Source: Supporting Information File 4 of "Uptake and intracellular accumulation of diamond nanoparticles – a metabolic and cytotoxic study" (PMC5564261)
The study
The authors add several types of diamond nanoparticles (nanodiamonds), differing in production method, size and surface chemistry, to SAOS-2 human osteoblast-like cells. They measure metabolic activity, count stained nuclei and film living cells.

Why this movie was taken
It is the control without nanodiamonds, for comparison with the films of cells given particles. For live imaging, cells were seeded in a glass-bottom dish and grown for 24 h beforehand; the chamber was kept at 37 °C, 5% CO2 and 95% humidity. It is a single phase-contrast view with no fluorescent marker, so brightness and colour do not report any molecule. The printed clock (hours:minutes) runs from 00:00 to 68:50, which with 414 frames fits one frame every 10 min. Scale bar 200 µm; by that bar the field is about 1.8 mm wide, wider than expected from the 40x magnification given in the methods.

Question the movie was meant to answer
How do SAOS-2 cells behave over about three days in culture when no nanodiamonds are added?

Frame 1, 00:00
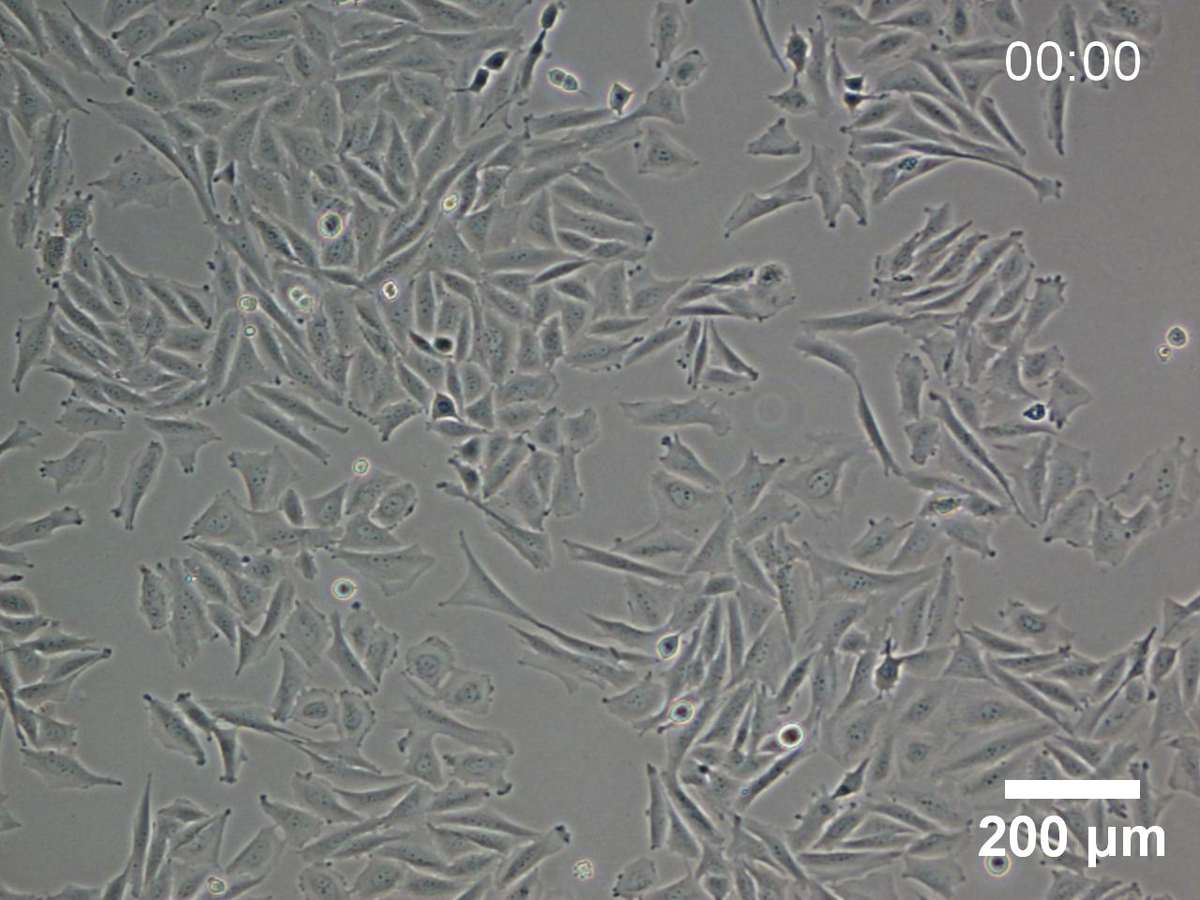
SAOS-2 cells are a human osteosarcoma line with osteoblast-like character. Each cell grips the glass through integrin-based adhesions, pulls on them with actomyosin, and crawls by extending lamellipodia. Like other adherent cells, they generally round up to divide, then respread as two daughters, so free glass should be filled by both migration and proliferation. This line lacks functional p53 and RB, so crowding may restrain its cycle less strictly than in normal osteoblasts. With no nanodiamonds added, the film asks how far growth, movement and death proceed unaided over three days, the baseline for judging any particle effect.

After a day of attachment, the population is well spread but subconfluent. Cells lie in cohesive patches, many spindle-shaped and aligned with their neighbours, while those beside open glass are often broader and polygonal, some with thin, ruffled margins or long trailing tails that suggest migration. Flattened cells show nuclei with dark nucleoli, as expected of interphase cells making ribosomes. A few are rounded and refractile; these could be entering mitosis, loosely attached or dying, and one frame cannot separate these. The smallest bright bodies are probably dead cells or debris, a minor background loss before any treatment.

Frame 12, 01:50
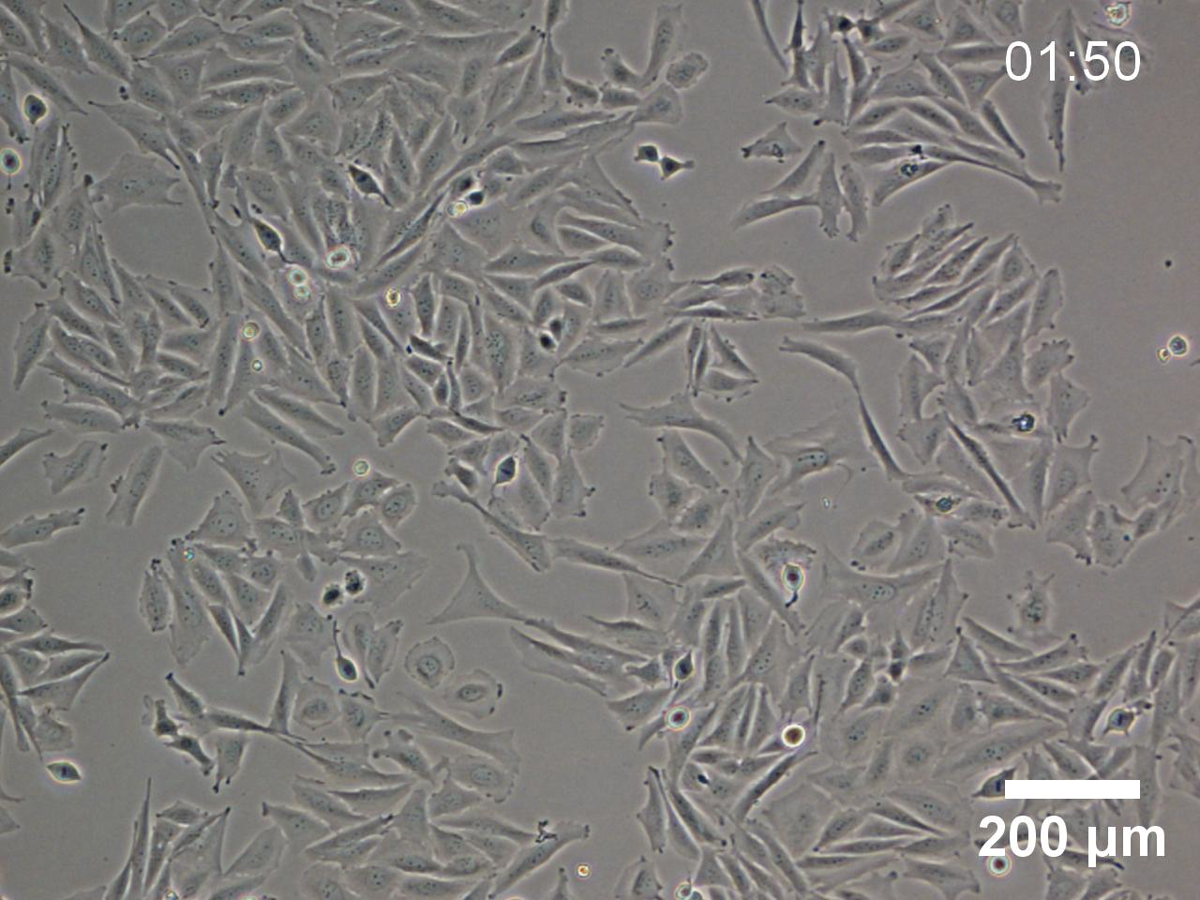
The culture is cycling actively: within two hours several cells divide. A spread cell at the free edge of the upper patch withdraws its margins, is round by 01:00 and has become two compact daughters by 01:50. Its dark central bar at 01:00 to 01:30 is probably the metaphase plate. A broad cell in the central gap rounds, splits by 01:10 and has respread daughters by 01:50. Two cells inside the dense patch also divide, so contact with neighbours is not stopping the cycle here.

In other cells, CDK1 activity remodels adhesions, while cortical myosin tension and osmotic pressure round the cell and make room for the spindle; adhesions rebuild after cytokinesis. This fits the quick retraction and respreading, with a rounded phase of roughly half an hour.

Some bright bodies that were ambiguous at the start neither divide nor flatten, so they are more likely dead, detached or arrested than in normal mitosis. Patch outlines barely shift, so free glass is not yet visibly filling.

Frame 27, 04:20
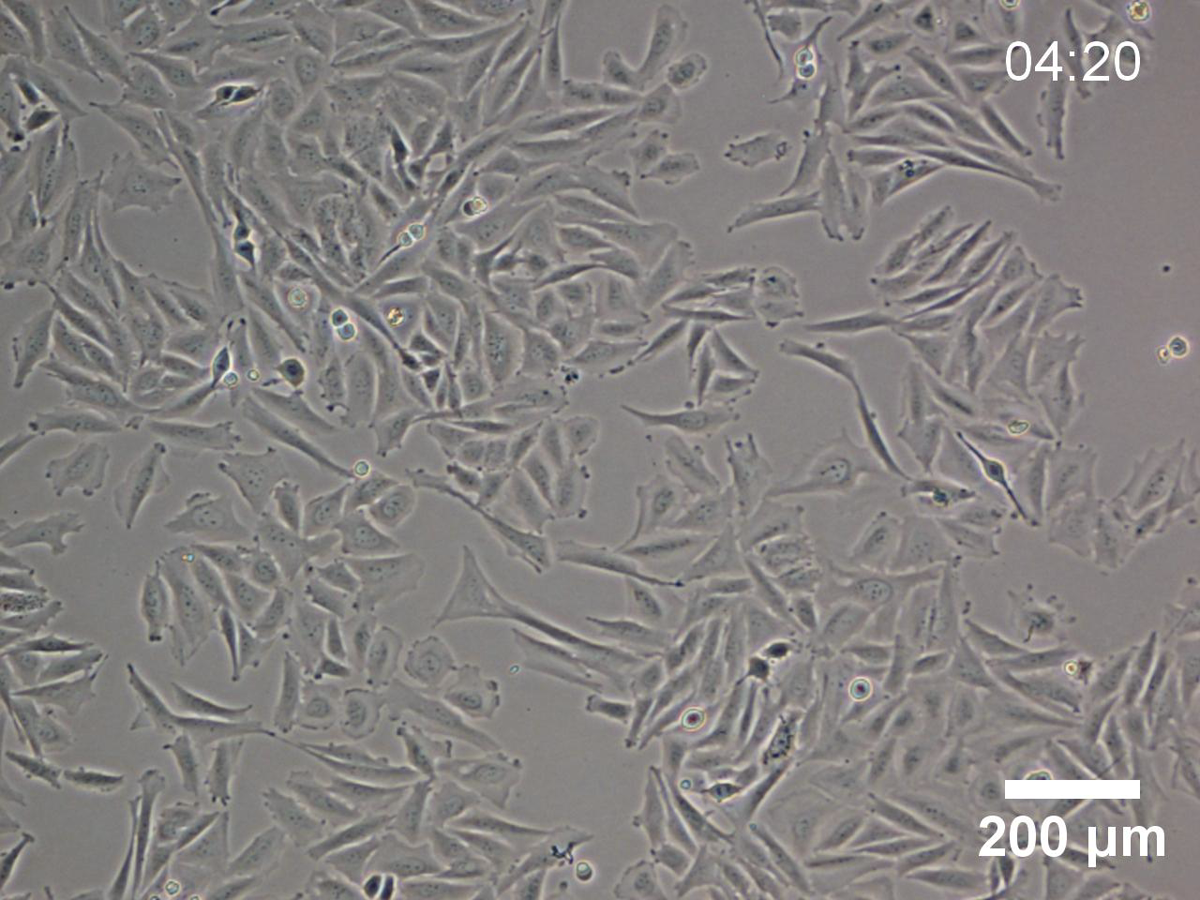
SAOS-2 cells are in a wave of division that runs through both dense patches, showing that crowding still does not block the cycle. In the upper patch, two touching cells contract by 02:40, are round by 03:00 and have both split by 03:30; their four daughters are mostly flat by 04:20. They may be sisters still in step from a shared earlier division. Near them, a long spindle cell draws in to a round body at 04:00, keeping thin tails along its old axis, and its two daughters lie on that axis at 04:20. In other cells, such retraction fibres carry the memory of interphase adhesion and help orient the spindle, which would keep daughters aligned with neighbours. In the lower-right patch, at least six more cells split between 02:20 and 04:00, one of them showing a dark bar, probably its metaphase plate, at 03:20.

The compact pair seen earlier at the free edge is already flat by 02:40, so adhesion recovers within about an hour. Free glass is little changed. One cell in the lower patch stays round from 02:40 to 04:20, so it may be delayed in mitosis or detaching.

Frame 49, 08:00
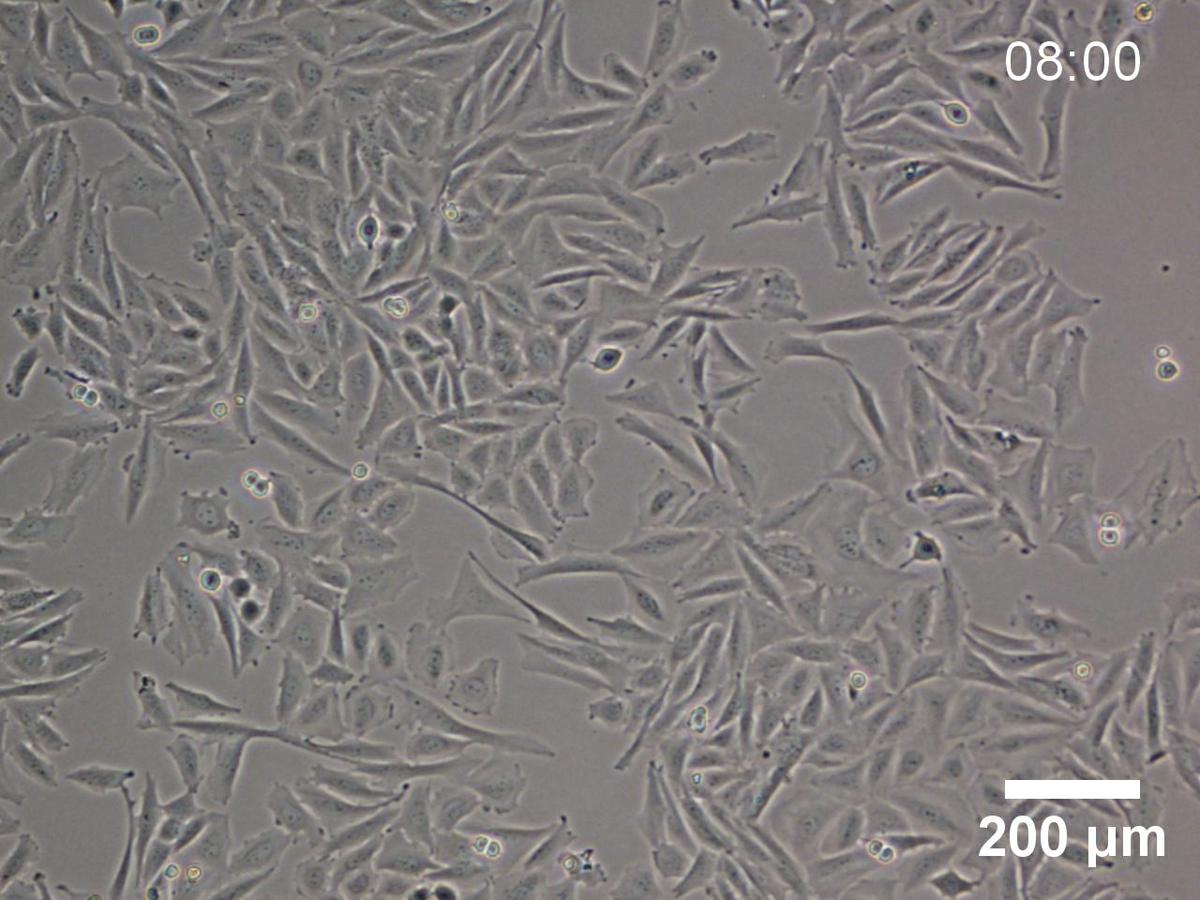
SAOS-2 division continues and now includes the looser cluster below the dense upper patch. There, one cell rounds by 06:50 and is two bodies by 08:00. Another has split by 07:20, and its daughters are still compact 40 minutes later. A cell in the right-hand group, near open glass, divides on a similar schedule. Cycling therefore seems to proceed at both high and low local density, consistent with weak checkpoint restraint in this line.

In the upper patch, a large cell rounds from 05:30 to 06:10, is many-lobed at 06:50 and is flattening by 07:20. Apoptotic blebbing can look similar, but recovery favours cortical blebs around cytokinesis, probably where myosin-driven pressure detaches membrane from cortex; a multipolar division remains possible.

The cell that had stayed round in the lower patch finally splits at 07:20, about four and a half hours after rounding, and by 08:00 one daughter seems to be flattening while the other is still refractile. Its spindle checkpoint may have held it until its chromosomes were attached, though chromosomes are not labelled. Long rounding alone therefore does not mean death. Another round body nearby still has not respread, so arrest or death remains possible there. The large gaps remain, so new cells are mainly packing existing patches.

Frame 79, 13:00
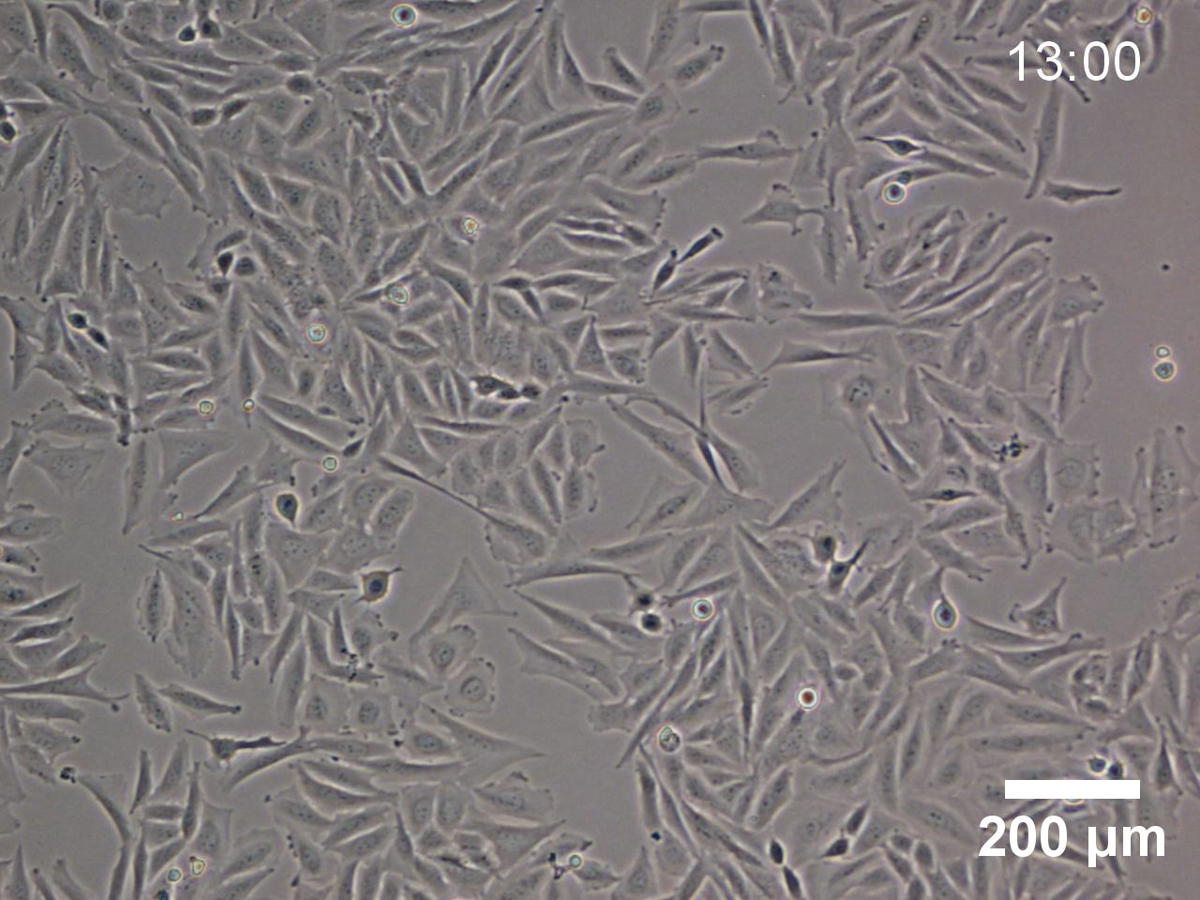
SAOS-2 proliferation remains brisk, especially at the border between the lower-right patch and the central clearing, where several cells divide in succession. One contracted cell has split by 08:50 and its daughters are flattening by 09:40. A broad cell with a large nucleus draws in to an elongated shape by 11:20, is round at 12:10 and has become two compact daughters by 13:00, so even well-spread cells still give up adhesion to enter mitosis.

Neighbours that round side by side need not keep the same pace. In the lower patch, one cell rounds at about 09:00; a neighbour beside it rounds by 10:30, splits by 10:50 and has flattening daughters by 11:50, while the first is still round and refractile at 13:00. In the upper patch, another cell stays round from about 08:50 to 12:10, then splits by 12:30 and its daughters begin to flatten within 20 minutes. A prolonged spindle checkpoint could explain such delays, but phase contrast cannot tell a held mitosis from arrest until the cell divides or dies. Another round body in the lower patch persists throughout, so death or arrest is likely there.

Small spaces at left-centre are narrowing, and a spindle cell now lies beyond the upper-right patch, probably by migration. The larger clearings persist.

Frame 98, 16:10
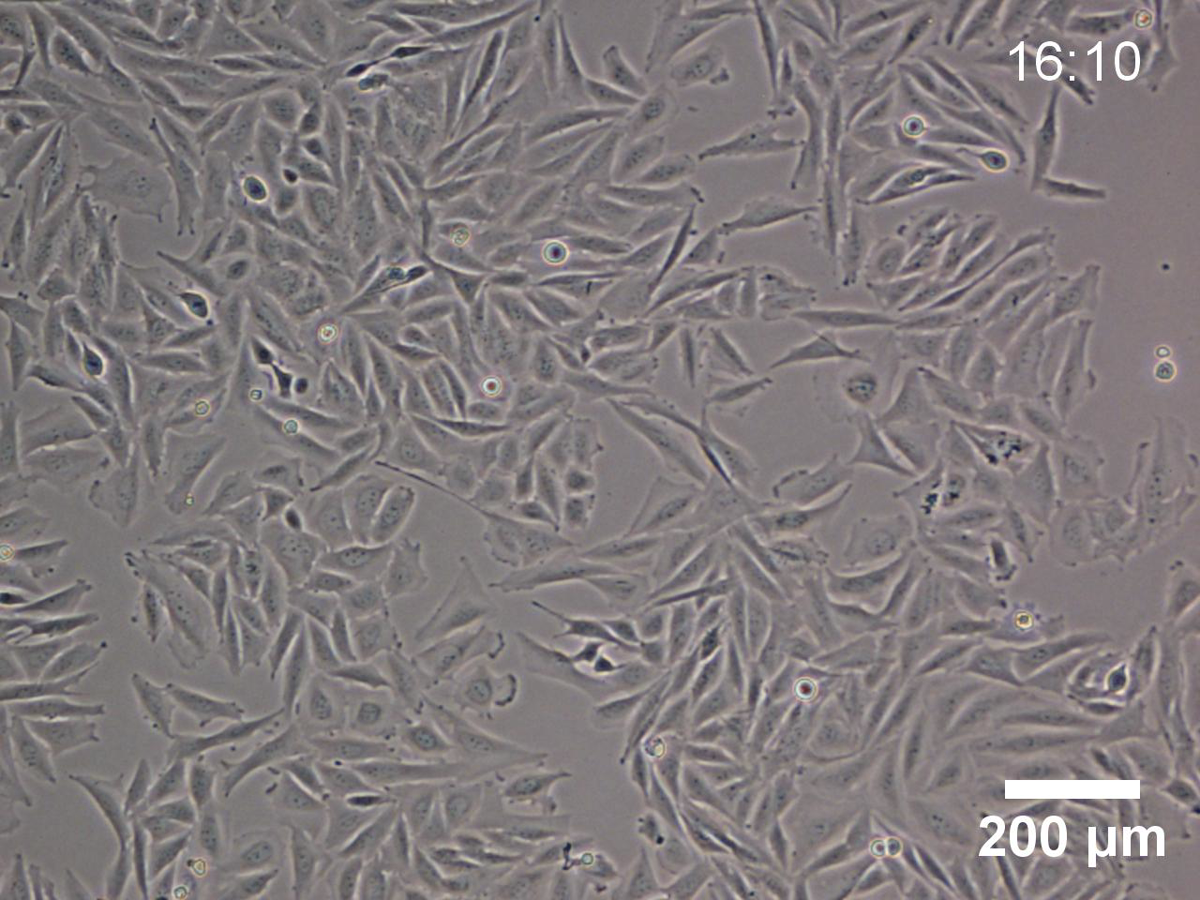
SAOS-2 growth continues at full pace, and divisions now come in local clusters. At the edge of the cohesive island above the central-left gap, one cell shows a dark bar, probably its metaphase plate, at 14:00. It has compact, flattening daughters by 14:40, when a near neighbour has rounded; that neighbour has split by 15:10. Three other adjacent cells bordering the lower gap divide almost together by 15:40. Shared ancestry could explain this timing, though chance could too in so active a culture. A cell that divides at the gap's margin by 14:00 has broad, flat progeny there by 15:40, so adhesion can recover within about 100 minutes.

Death probably proceeds alongside. In the upper patch, a dark, contracted cell draws in between 13:30 and 14:40 to a small refractile sphere that has not respread by 16:10. This suggests early apoptosis without any particle exposure, but a mitosis stalled after rounding could look the same, and phase contrast cannot report caspase activity. Featureless glass has shrunk by nearly half since the start as small spaces fill, while the larger clearings remain.

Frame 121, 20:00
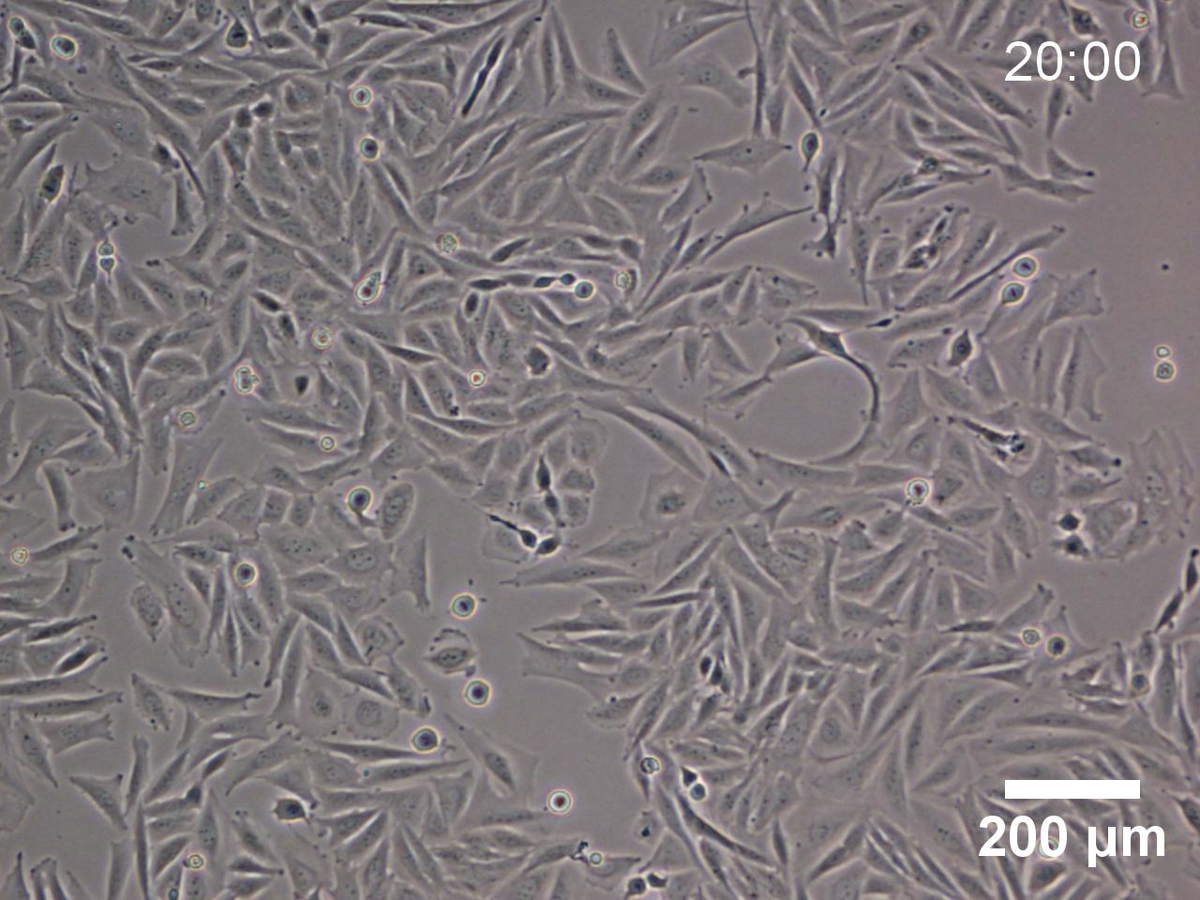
SAOS-2 division now begins to reshape the borders of free glass. Beside the small right-of-centre clearing, a thinly spread cell is round by 16:50 and two bodies by 17:30. The upper daughter re-anchors as a compact, triangular cell, while the lower stretches along the rim into a thin strand by 18:40 and a smooth concave arc by 20:00. This shape suggests an edge held taut by actomyosin between distant adhesions, following the rim rather than sending a broad lamellipodium across the glass, though actin is not labelled. Just below, another cell is round at 18:00, split at 18:40 and flattening soon after.

Two long-rounded cells now meet opposite fates. In the lower patch, the cell round since about 09:00 splits at 17:30, roughly eight hours later; one daughter is darkening by 18:30 while the other stays refractile. In the upper patch, the sphere that formed by 14:40 breaks into blebs at 18:00, so death is now likely for that cell.

More divisions are probably starting: cells at the margin of the lower central gap contract around 19:20 and several are round at 20:00, though their outcome is unknown. Below the right-of-centre clearing, a cell laden with dark granules becomes refractile at 19:20 and looks smaller at 20:00; death is likely there too.

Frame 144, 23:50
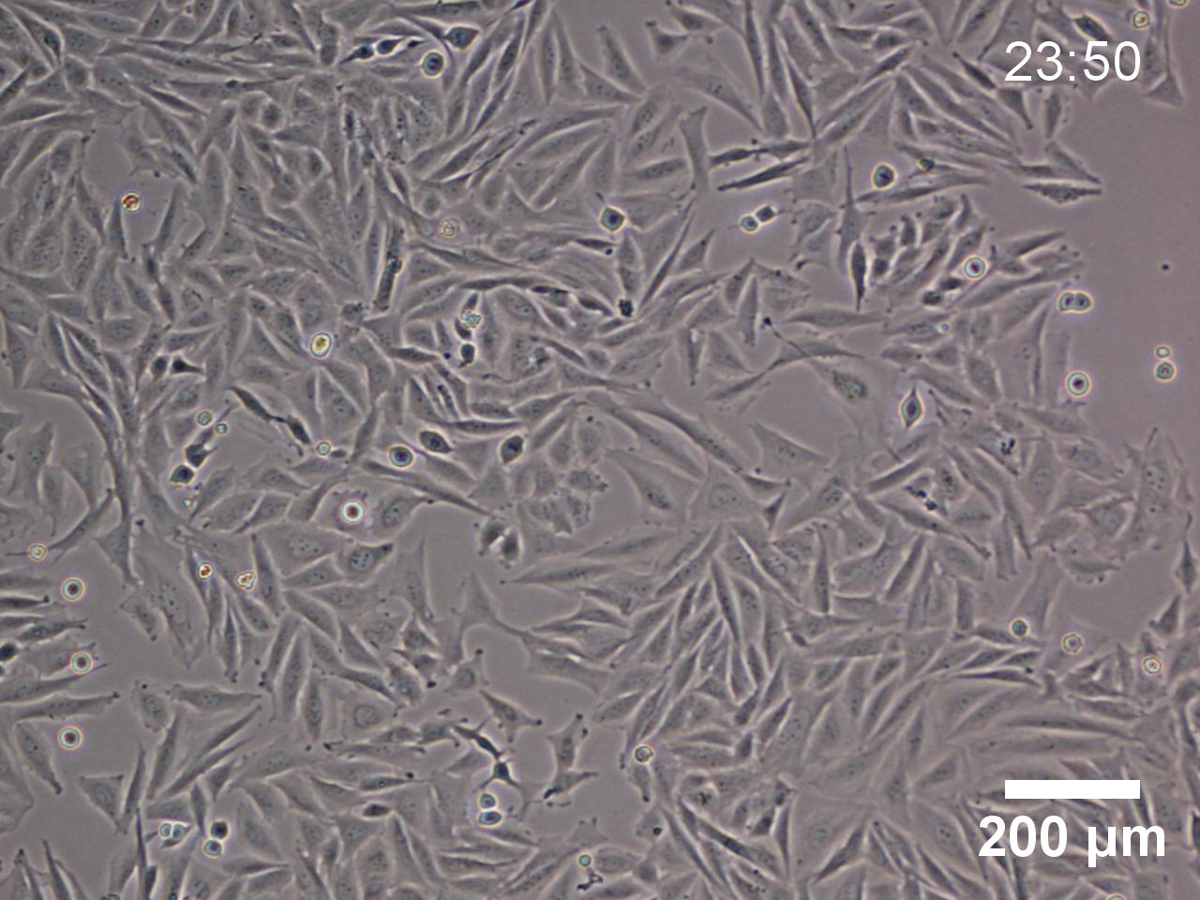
SAOS-2 daughters now begin to bridge free glass. Three cells that were round beside the lower central gap at 20:00 proved to be in mitosis: all are paired by 20:40 and flattening by 21:20. One upper daughter appears to become the branched cell reaching into the gap by 22:00, and by 23:50 a thin cell there touches the opposite patch. Newly re-adhering cells are therefore probably probing the glass with protrusions, joining patches as well as packing them. In the right-of-centre clearing, the taut arc loosens after 20:40, and a broad cell occupies its former rim by 23:50, consistent with lost tension or adhesion followed by spreading.

Rounding can also end in death. In the left patch, two adjacent cells round up; one is granular and fragmented by 21:20, while the other stays round from 20:40 to 22:30 and breaks up by 23:10. This suggests apoptosis, possibly after failed mitosis. A nearby cell remains round for over three hours, so arrest or death is likely.

